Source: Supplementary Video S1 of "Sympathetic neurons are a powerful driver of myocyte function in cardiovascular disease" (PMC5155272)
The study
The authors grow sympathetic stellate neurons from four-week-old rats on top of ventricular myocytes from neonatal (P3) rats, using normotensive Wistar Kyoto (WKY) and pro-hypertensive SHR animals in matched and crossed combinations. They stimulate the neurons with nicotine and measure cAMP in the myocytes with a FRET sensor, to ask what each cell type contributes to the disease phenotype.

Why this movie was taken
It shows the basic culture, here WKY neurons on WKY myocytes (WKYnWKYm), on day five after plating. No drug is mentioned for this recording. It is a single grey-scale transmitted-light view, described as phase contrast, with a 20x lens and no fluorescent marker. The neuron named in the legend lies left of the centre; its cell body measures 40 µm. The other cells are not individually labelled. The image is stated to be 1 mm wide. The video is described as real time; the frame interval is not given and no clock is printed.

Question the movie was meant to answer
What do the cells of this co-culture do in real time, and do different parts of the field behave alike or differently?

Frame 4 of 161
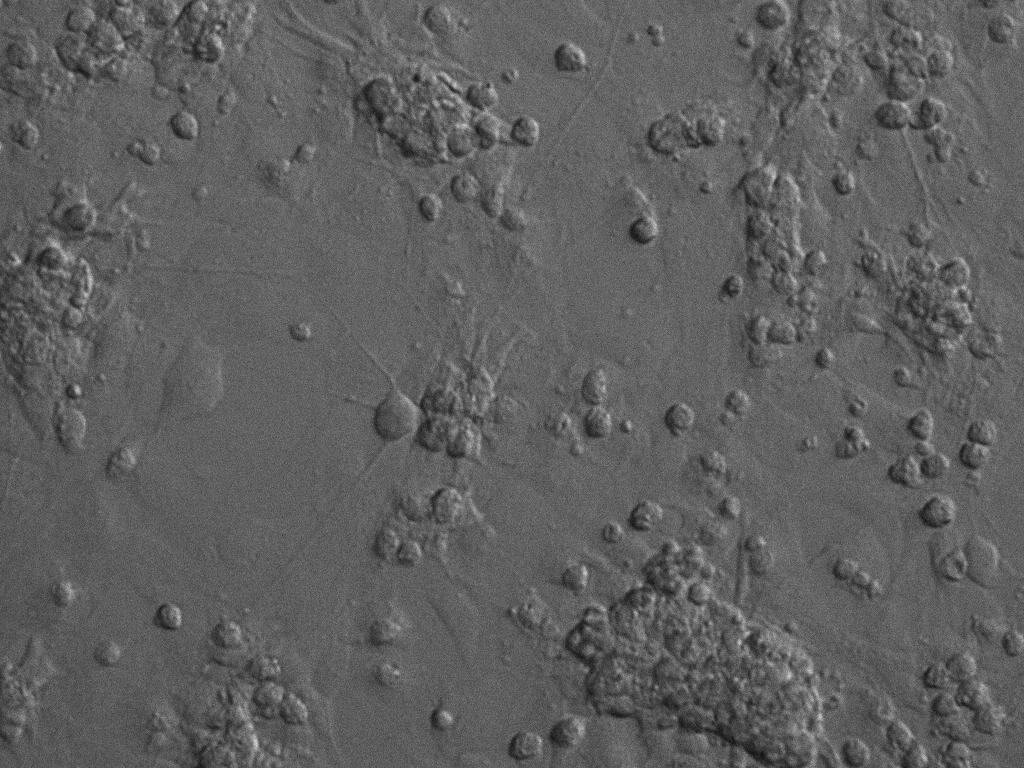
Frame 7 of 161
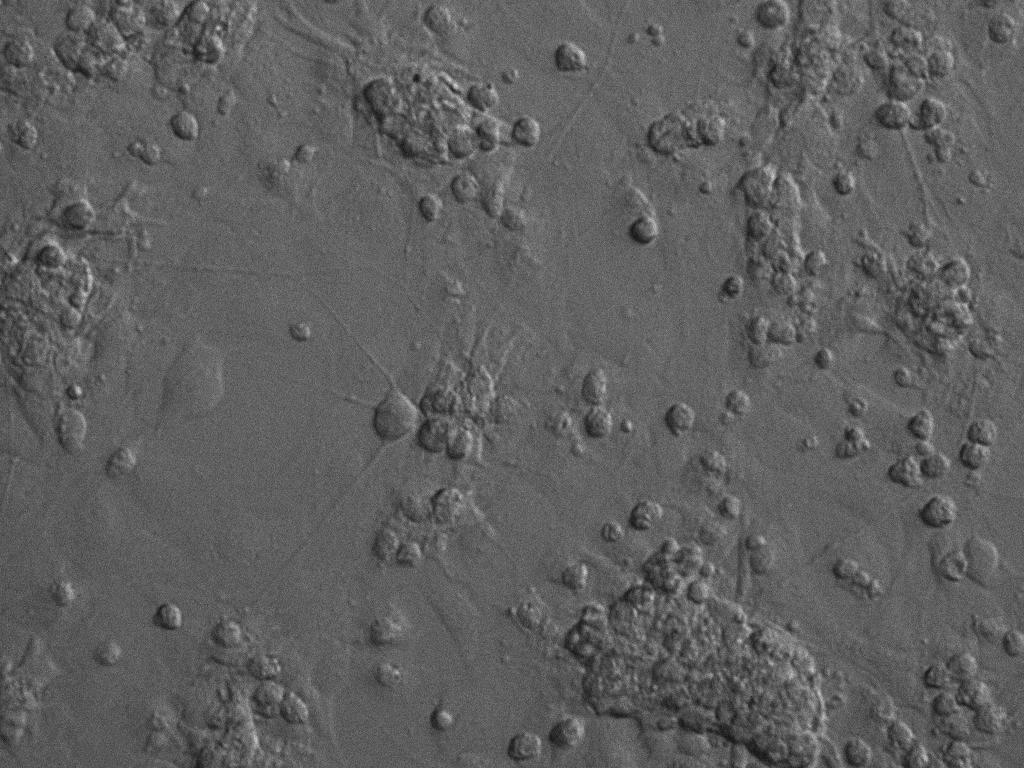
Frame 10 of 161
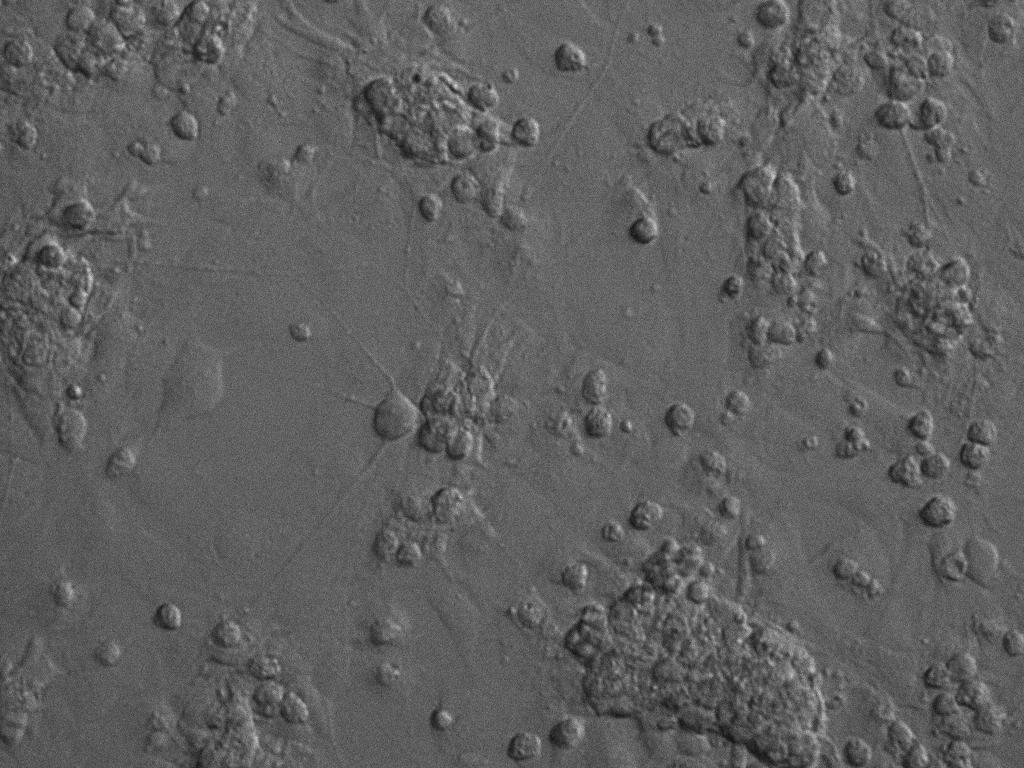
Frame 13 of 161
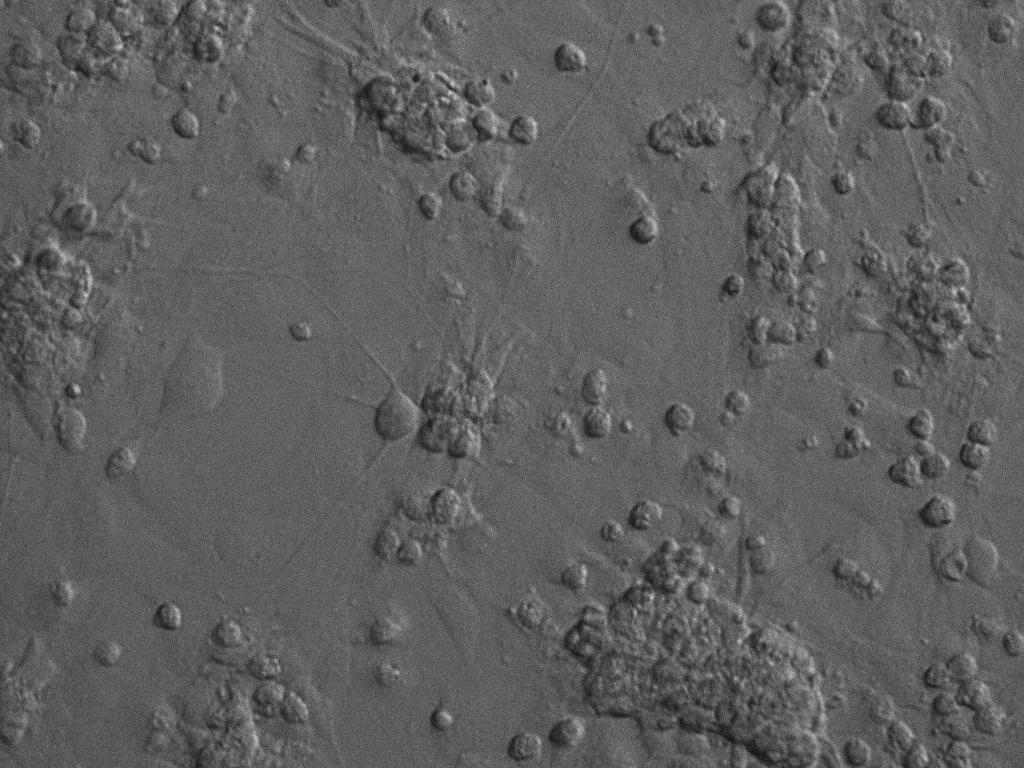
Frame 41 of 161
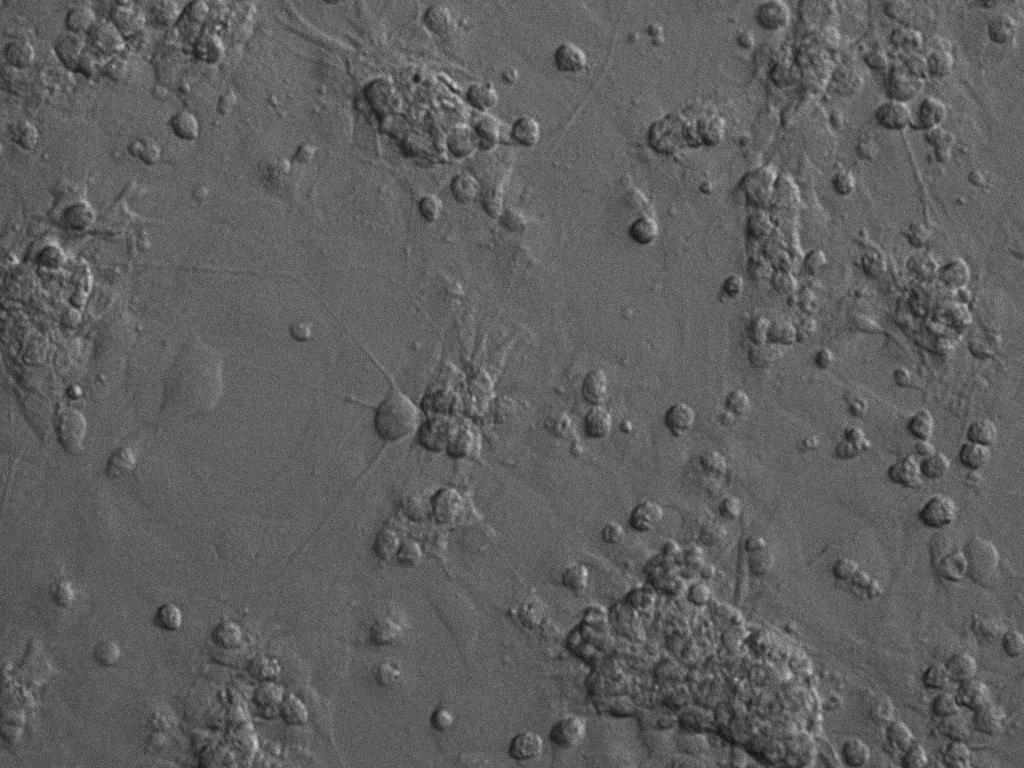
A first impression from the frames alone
The usual pacemaker's rhythm may survive a beat that started elsewhere, as if it were protected. Seen: the gap of about 15 frames before the beat near frame 39, which begins at the upper left, is followed by a gap of about 7-8. Together they make two usual 11-frame cycles, and the upper right leads again at frame 47. Known: a pacemaker invaded by a propagated beat normally resets, so the next beat should come about a full cycle after frame 39. Inference: the upper-right pacemaker may have fired near frame 35 without exciting its surroundings (exit block), and was then shielded from the frame 39 wave (entrance block), as in parasystole. Weak coupling between patches would favour this. A triggered early beat at frame 47 is the main alternative, and there is only one such event.

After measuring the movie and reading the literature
One early heartbeat does not prove protected pacemaker
In a beating culture of rat heart cells, one late beat that began on the opposite side was followed by one early beat, together filling two normal cycles, but this single event does not show that the usual pacemaker was shielded, and shifting start sites are already known in such cultures.

What counts against the proposal comes first. A shielded pacemaker needs a concealed discharge, a wave that reaches the pacemaker without resetting it, and repetition. The discharge was looked for and not seen; the invading wave cannot be traced from the left; the event occurs once; timed pacing cannot be run.

Sheets of newborn rat ventricular cells beat by themselves, led by whichever patch fires first. Here that patch lies at or beyond the upper right: in 12 of 13 timed beats it leads the upper left by 0.80-0.87 frame. The first reader's exception is real. After 15.4 frames, the beat at 37.8 begins at the upper left (1 of 13), and the usual side leads again 6.9 frames later. The sum, 22.26 frames, matches two regular cycles (22.07). Missing frames are unlikely: the early beat has the lowest fitted amplitude in 11 of 11 regions, and the resting signal before it fits 5-6 frames after a beat, although single tiles did not show the weakening clearly.

Does this mean protection? The upper right contracted 0.03 frame after the near side of the top-centre cluster, where the usual delay between them is about 0.5. So it either fired for itself, or was reached from above the frame. Its internal sequence was the least normal of 13 beats (correlation 0.53 v 0.82-0.95), which leans away from firing by its usual source, but the shift is a few hundredths of a frame and does not settle it. No hidden twitch appears near 33.5, the expected time; an upper-right-wide twitch of 10% would have been found, one of 5%, or one off-field, would not. Of two pauses longer than 14 frames, only this one was followed by a short interval; the other was followed by 12.7 and 13.1. A pause therefore needs no concealed discharge. A sum this close would arise by chance perhaps 4-10% of the time, judged after the fact.

I favour competing, irregular pacemaker areas (about 50%), with the cause of the early beat unknown. A triggered or re-entrant early beat is next (25%), then one source above the frame (13%); protection gets 10%. Seen are timing and order; every mechanism is inferred.

The source paper does not analyse rhythm in the text searched, the supplement or Figures 1-5. Moving activation sites and pauses are known in neonatal rat monolayers (PMC4452796), and pacemaker translocation in stem-cell sheets (PMC8920264). What is left as new is one two-cycle coincidence. Longer calcium or voltage recordings with timed pacing of the upper left would decide.

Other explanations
1. Protected pacemaker (parasystole), concealed discharge near 33.5: about 10%. For: 22.26 is close to 22.07; chance of a match within 0.19-0.5 frame is about 4-10% if the early interval could fall anywhere from 5 to 15 frames (post hoc); UR's altered internal sequence allows that it was invaded from above and not reset. Against: no twitch at 30-35; no visible wave into UR from the left; the rhythm does not keep its grid after the other pause (14.58 + 12.66 = 27.24; 12.66 + 13.14 = 25.80); one event.
2. Triggered or re-entrant early beat at 44.7, with the sum a coincidence: about 25%. For: a short interval after a pause; fitted amplitude lowest in 11 of 11 regions, e.g. UR top 1.02 v 1.12-1.16. Against: it starts on the usual side in the usual order; no voltage or calcium record.
3. One source above the frame made the whole altered beat: about 13%. For: near-simultaneous top edge and the UR sequence change. Against: the slightly later strip between the two sides; and a normal reset would predict about 11 frames, not 6.9, so it needs a second cause.
4. Dropped frames before 44.7: about 2%. Against: the resting signal at frames 43-44 (+0.012, -0.003) fits 5-6 frames after a beat, not 9-10 (about -0.03), and the beat is weaker in the regional fits.

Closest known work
Nearest: PMC4452796 (opened, keyword passages): neonatal rat cardiomyocyte monolayers, calcium mapping over 30 s, mean 1.3-2.8 activation sites, variable intervals, occasional pauses. Same: cell type, shifting origin, irregular timing. Differs: whole dish, fluorescence, no neurons. Left as new here: only that one altered-origin beat and the next early beat add up to two cycles (n = 1).
PMC8920264 (opened, passages): pacemaker translocation across consecutive beats in stem-cell-derived cardiomyocyte cultures on electrode arrays. Same: origin moves between beats. Differs: cell source, 500 micrometre threshold, long-run statistics.
PMC9541716 (opened, passages): beat rate variability of murine ventricular cultures; differs: stretch and blockers.
PMC12900431 (opened, passages): phase response of human stem-cell spheroids used to model modulated parasystole; supplies the test needed here, not a spontaneous protected focus in a sheet.
PMC12666964 (not opened, search abstract): clinical criteria for parasystole, at least three beats marching out plus occasional fusion beats; this movie cannot meet the first.

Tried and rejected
Tests the protected-pacemaker claim needs: (a) concealed discharge: run, none found, blind below about 5-10% UR-wide and off-field; (b) invasion of UR without reset: invasion from the left not seen, invasion from above or off-field not testable; (c) repetition: 1 of 2 long pauses fits, and the altered beat occurs once; (d) timed pacing: cannot be run.
Also: repeated frames (none); dropped frames (unlikely).
Results against my own reading: the two-cycle match has only about a 4-10% chance under a loose uniform model; UR's internal sequence at 37.8 is the least normal of 13 beats, against simple fusion by the usual source (vertical gradient +0.0075 v -0.006 +/- 0.003); the horizontal change is nil within error. Against a truly early beat: with a fixed window, individual tiles did not show it clearly weakest (lowest in 23% of 371 tiles, although its mean of 0.514 was the lowest of 13).
One gradient script stopped on missing values and was redone robustly. Seven literature searches and one more found no spontaneous protected focus in a cardiomyocyte sheet; coverage is limited to openly licensed titles and abstracts.

